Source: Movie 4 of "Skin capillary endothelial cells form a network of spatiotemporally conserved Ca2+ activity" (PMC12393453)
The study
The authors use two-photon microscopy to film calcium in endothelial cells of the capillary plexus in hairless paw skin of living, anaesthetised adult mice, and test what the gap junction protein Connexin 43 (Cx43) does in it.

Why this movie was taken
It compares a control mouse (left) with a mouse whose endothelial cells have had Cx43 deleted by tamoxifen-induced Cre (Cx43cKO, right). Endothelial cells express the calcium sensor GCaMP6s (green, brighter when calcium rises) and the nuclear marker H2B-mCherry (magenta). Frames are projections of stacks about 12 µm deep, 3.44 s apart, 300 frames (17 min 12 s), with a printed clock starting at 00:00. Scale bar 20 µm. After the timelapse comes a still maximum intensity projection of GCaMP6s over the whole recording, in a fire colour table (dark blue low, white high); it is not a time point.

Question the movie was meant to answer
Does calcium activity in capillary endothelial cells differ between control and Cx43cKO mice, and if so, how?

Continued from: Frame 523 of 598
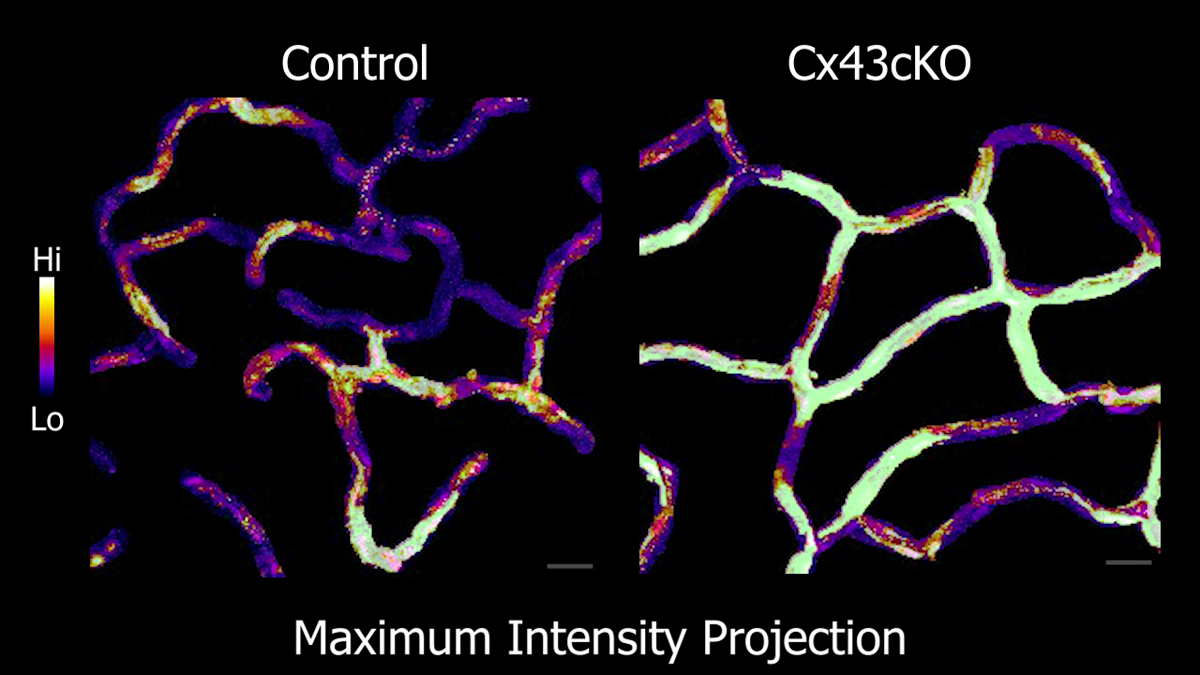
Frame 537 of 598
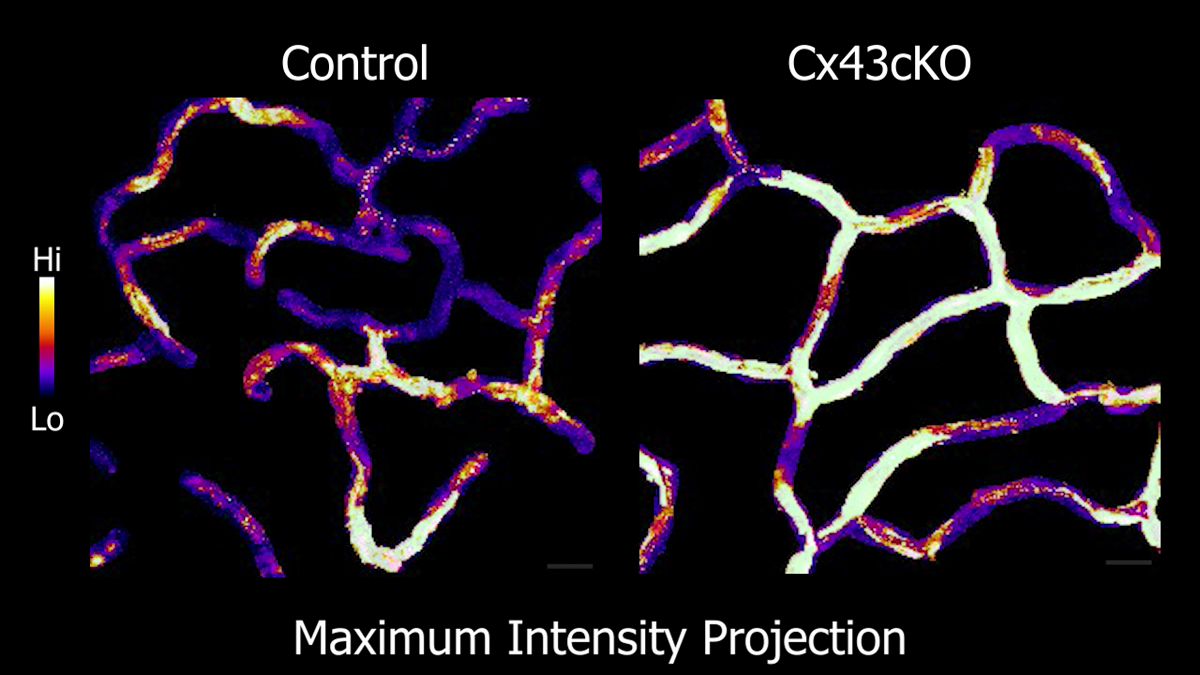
Neither plexus signals anew: the summary of peak GCaMP6s signal has now all but replaced the last calcium image, and the pattern of past activity is unchanged.

With the blend nearly gone, the low patch between the control stretch right of the short connecting segment and the right-hand junction stands out clearly, crossed only by small bright points. At least part of the wall there never rose strongly, so any signal linking the two sites either crossed it below detection or did not pass, and a shared trigger or independent firing becomes more plausible.

In the Cx43cKO plexus, the persistent segments reach the top of the scale across most of their width, while the upper-right loop and lower-right vessel carry narrow high strips beside low wall. Those strips probably belong to individual cells, or parts of them, supporting cell-by-cell control of calcium even without Cx43.

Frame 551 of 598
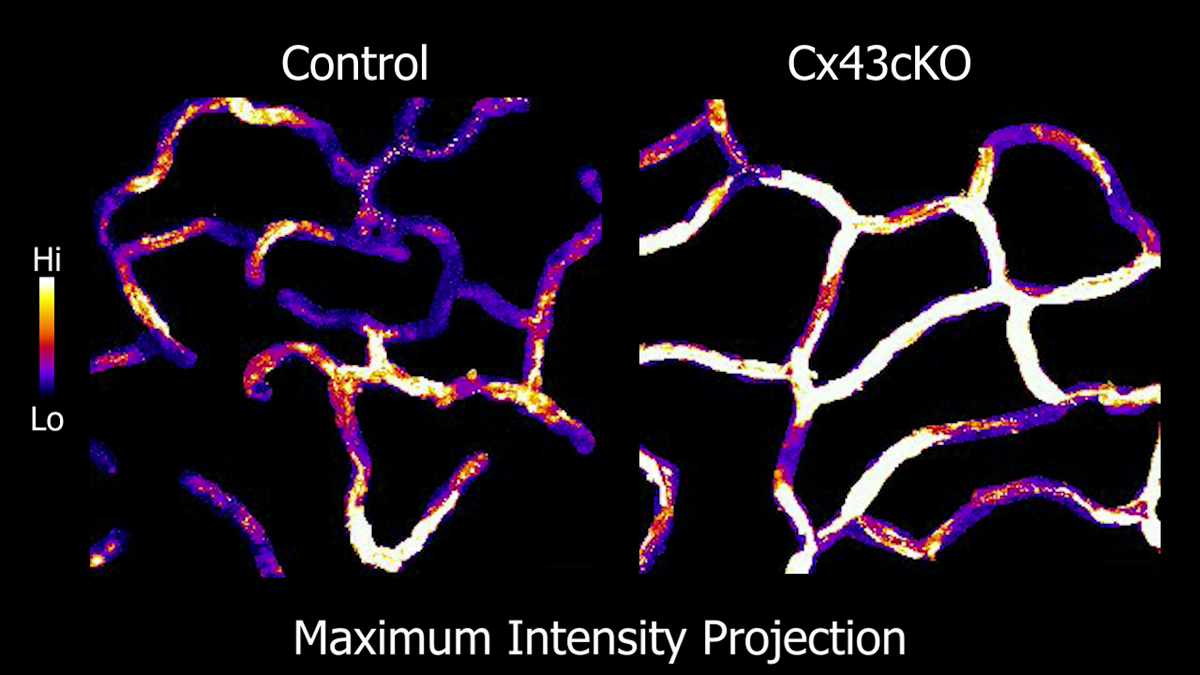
Neither plexus signals anew. The summary of peak GCaMP6s signal has lost the last trace of the timelapse image, and the pattern of past activity is unchanged.

The completed record shows two Cx43cKO stretches, one between the upper junctions and one in the vessel linking the upper-left and left junctions, that reached mostly intermediate peaks although cells at both ends reached the top of the scale. Sustained high calcium next door was therefore not enough to bring those cells to the same level, which fits weak messenger transfer without Cx43, or cells that differ in calcium entry and release. Similar sharp borders in the control mean this does not by itself demonstrate lost coupling.

In the control's upper branch, isolated bright points lie on otherwise low wall. In the timelapse most lasted only one or two frames, at scattered times. They could be brief subcellular calcium events, but single-frame noise kept by a maximum projection is likelier, so they are not evidence that whole cells fired.

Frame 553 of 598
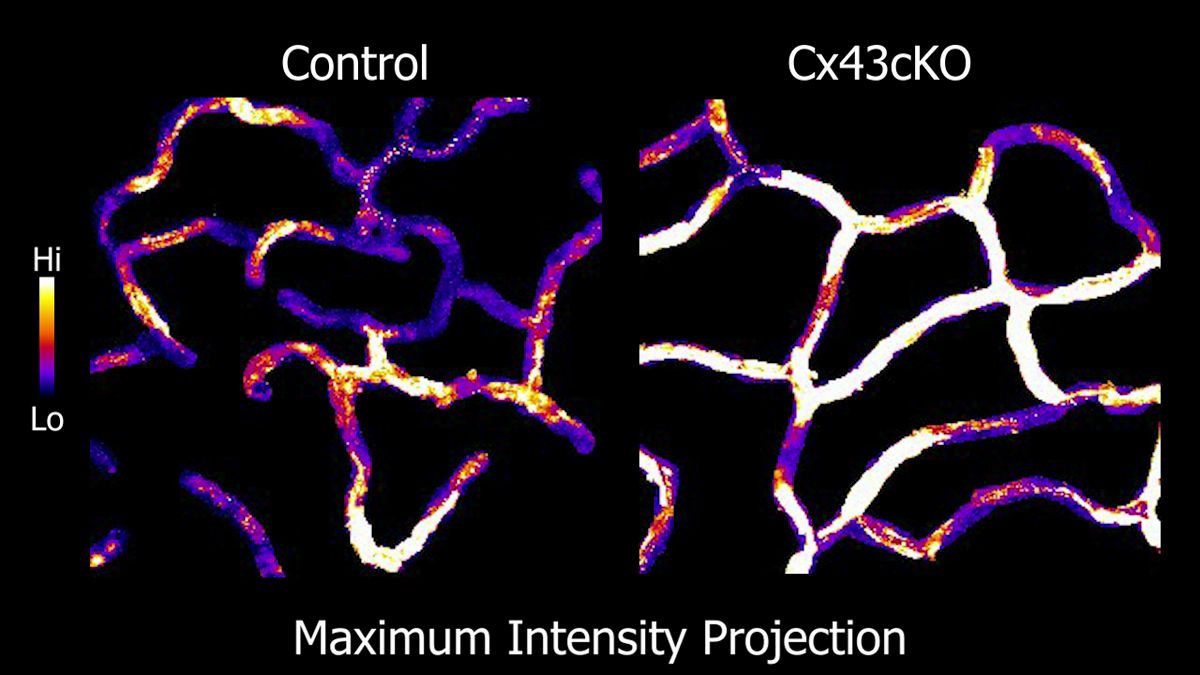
Neither plexus signals anew: the summary of peak GCaMP6s signal is a still record and is identical to the one before, so it adds no information about timing.

One detail bears on coupling. In the control segment rising from the right-hand junction, a narrow strip that reached high calcium runs alongside wall that stayed low, much like the strips in the Cx43cKO upper-right loop. Cells sharing the same short length of capillary, or parts of one cell, can therefore differ strongly in peak calcium with or without Cx43. Since they should experience similar flow, flow alone probably does not set who fires; each cell's own receptors, channels and stores likely matter too, although uneven sensor level or cell thickness could contribute. What distinguishes the Cx43cKO plexus remains the larger share of cells at high calcium and, from the timelapse, their persistence, in one field per genotype.

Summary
Capillary endothelial cells raise cytosolic calcium by ER release and membrane entry, then pump it back out, and gap junctions can share ions and IP3 between neighbours. Control cells kept cycling through this for 17 minutes. Separate cells flared, cleared, usually within 5–20 s at half height and at most in little over a minute, and refired: the short connecting segment at 02:10 and 02:48, and the lower bend repeatedly until 17:05. Neighbours sometimes fired in sequence (03:47–04:00, 04:11–04:35), but the order varied, and most neighbouring pairs tested, including the two limbs of the bend and the left-side cells, were no better aligned than chance. Several separated sites overlapped near 11:14, also within chance, and activity was sparse around 14:26–14:54 before returning. In the Cx43cKO plexus, a connected set of cells was high at 00:00 and stayed high to 17:05. Beside it other cells rose and recovered, notably one at the upper-right junction that fired about 20 bursts of roughly 10 s to a minute, while the upper-right loop stayed mostly low. Clearance therefore was not lost everywhere; continued calcium entry or release probably sustained the plateau.

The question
Yes, calcium activity differs in these two fields: control cells mostly make transient, repeated rises, whereas many Cx43cKO cells hold calcium high throughout. At half the display range, about 28% of the mutant vessel area is high in at least nine-tenths of frames, against under 1% in the control, although 65% and 45% respectively rise that high at some time. Frames 1, 107, 295 and 461 (00:00, 04:00, 11:14, 17:05) show the same mutant segments bright while the active control sites change. The peak summary (frame 553) cannot show duration. The movie answers clearly for this pair and only partly for the genotypes: it has one field each, possible display saturation and possibly unequal sensor levels. The authors' companion recordings agree in direction, with 0.4–4% persistently high vessel area in other control recordings and 14–31% in another Cx43cKO region, though display scaling may differ. This movie does not show how Cx43 loss causes persistence.

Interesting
1. Mutant cells differ sharply: persistent, pulsing and quiet cells lie side by side. Cx43 deletion may be mosaic, or cells may differ in calcium entry and release. The pattern is clear, the cause uncertain. The authors caption a companion movie, not examined here, as showing that the L-type channel blocker nifedipine lowers activity after Cx43 deletion, which points to voltage-gated entry. Staining the imaged vessels for Cx43 and recording membrane potential in persistent and pulsing cells would separate these.

2. Certain control sites refire, notably the short connecting segment and lower bend, while the loop above the segment stays low. These may be lasting hotspots set by local flow, contact with pericytes or nerves, or receptor levels. Repeated firing is certain here. In a companion control recording a similar stretch is bright again after 24 hours, and the authors report conserved activity to 14 days, so stable hotspots are likely; what sets them is a guess. Re-imaging with flow and pericyte labels would test it.

3. Strong control rises often stop at sharp borders, and only the short connecting segment clearly covaries with the wall at its base, part of which may be the same cell. In the mutant, the pulsing junction cell covaries with the segment descending from it, so some local coordination may survive Cx43 loss. In intact arteries, IP3-evoked calcium waves spread without gap-junction diffusion (PMC12243451), so Cx43 may matter here for something other than relaying waves. Confidence is low. Uncaging IP3 in one cell during faster imaging, in both genotypes, would test it.

